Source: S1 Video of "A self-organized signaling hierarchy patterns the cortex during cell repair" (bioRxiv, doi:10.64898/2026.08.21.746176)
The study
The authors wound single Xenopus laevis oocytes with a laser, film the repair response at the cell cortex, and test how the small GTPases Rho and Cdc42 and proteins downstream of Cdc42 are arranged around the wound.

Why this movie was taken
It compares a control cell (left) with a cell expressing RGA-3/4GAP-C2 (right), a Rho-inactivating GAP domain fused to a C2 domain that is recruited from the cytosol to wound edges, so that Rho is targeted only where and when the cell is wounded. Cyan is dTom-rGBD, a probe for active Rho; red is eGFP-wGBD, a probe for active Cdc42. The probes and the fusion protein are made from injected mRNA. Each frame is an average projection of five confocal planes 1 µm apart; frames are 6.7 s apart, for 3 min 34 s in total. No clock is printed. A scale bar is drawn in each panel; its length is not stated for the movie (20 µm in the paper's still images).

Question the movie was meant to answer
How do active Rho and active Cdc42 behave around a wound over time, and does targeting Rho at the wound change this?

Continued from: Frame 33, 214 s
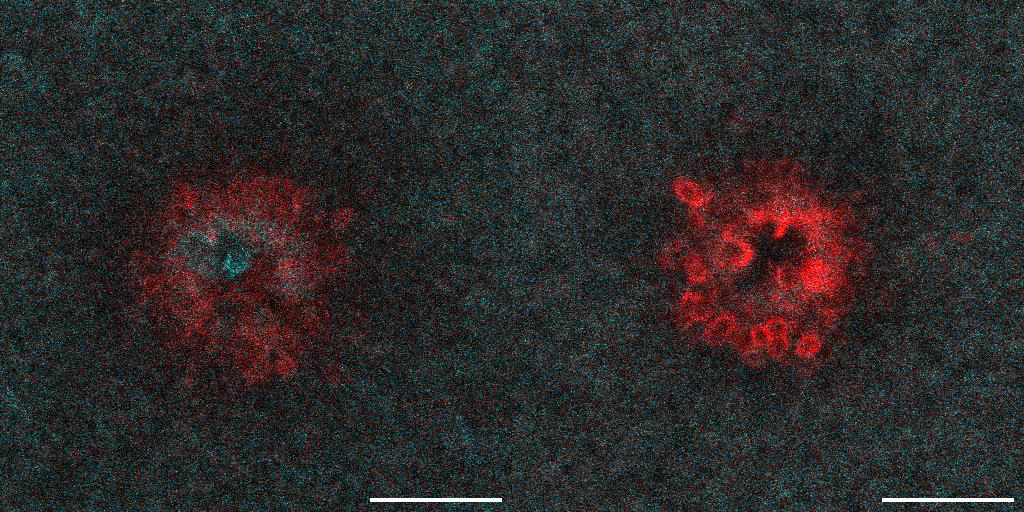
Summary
The oocyte repairs its surface by switching on Rho and Cdc42 in zones that, in earlier work, direct actin assembly and myosin-2 contraction. Both cortices are quiet through 13 s and wounded by 20 s. In the control, faint Rho and Cdc42 zones appear together by 40 s around a separate Cdc42-probe-rich centre. They sharpen by 100 s into active Rho inside active Cdc42, probably through local activation and inactivation, leaving a weak outer Rho halo at the far border of Cdc42. From 60–80 s the zones and probe-bearing bodies outside them move inward together, which suggests that contraction pulls in the cortex. Rho is dimmer by 140 s, closure slows by 174 s, and the Rho rim breaks up by 187–194 s. By 214 s the opening is largely filled and Cdc42 has dimmed.

The GAP-C2 cell never shows a Rho zone. Its Cdc42 halo becomes a ragged ring by 60 s and a strong one by 80–100 s, around an opening about as wide as the control's. The inner edge stays nearly still until about 110 s, then advances in lobes; from 140 s it moves about as fast as the control's, with little inflow of outside bodies. At 214 s a small, irregular opening remains, surrounded by bright Cdc42.

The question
Active Rho and active Cdc42 sort into concentric zones in the control, Rho inside (40–100 s), and close together (60–174 s). Wound-targeted GAP leaves no detectable Rho zone in any frame, so the movie shows this effect clearly for this pair of cells. Cdc42 still activates strongly and clears from the centre, but its band extends into the territory where Rho would lie (80–100 s), becomes lobed (160 s) and starts inward 40 s or more later than in the control. Why this happens is answered only partly. There is one cell per condition, probe expression may differ, a GAP-dead control is missing, and actin, myosin-2 and Abr are not shown.

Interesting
1. An early Cdc42-probe pool fills the control wound centre, peaks near 60–67 s and fades while the ring brightens. It may be active Cdc42 on newly fused membrane, or probe held in wound material. Similar pools appear in two other movies of this study, without matching Toca-1 or Arp2/3, so the pool probably does not build actin as the ring does; a third wound lacks it. I am moderately sure it is separate from the ring, but unsure what it is. A membrane dye and a non-binding wGBD mutant would test this.

2. The GAP-C2 cell forms a lobed inner edge and probe-rimmed compartments, prominent by 194–214 s. Cdc42-driven actin may be enclosing membrane, or these may be fused vesicles: Cdc42 is recruited to exocytosing cortical granules in mature eggs (PMC6910828). Similar structures near the control wound make Rho dependence uncertain. Membrane and actin labels in z-stacks, with Arp2/3 or myosin-2 inhibition, could separate these.

3. Without detectable Rho, the Cdc42 zone still advances, and it stays bright at 214 s while Cdc42 dims in the control. The advance may be mostly a moving wave of activation, since outside bodies barely follow; shutdown may need Rho or follow closure, and focus could contribute. I have low to moderate confidence. Longer movies with an actin label, and myosin-2 inhibition with Rho intact, would distinguish these.

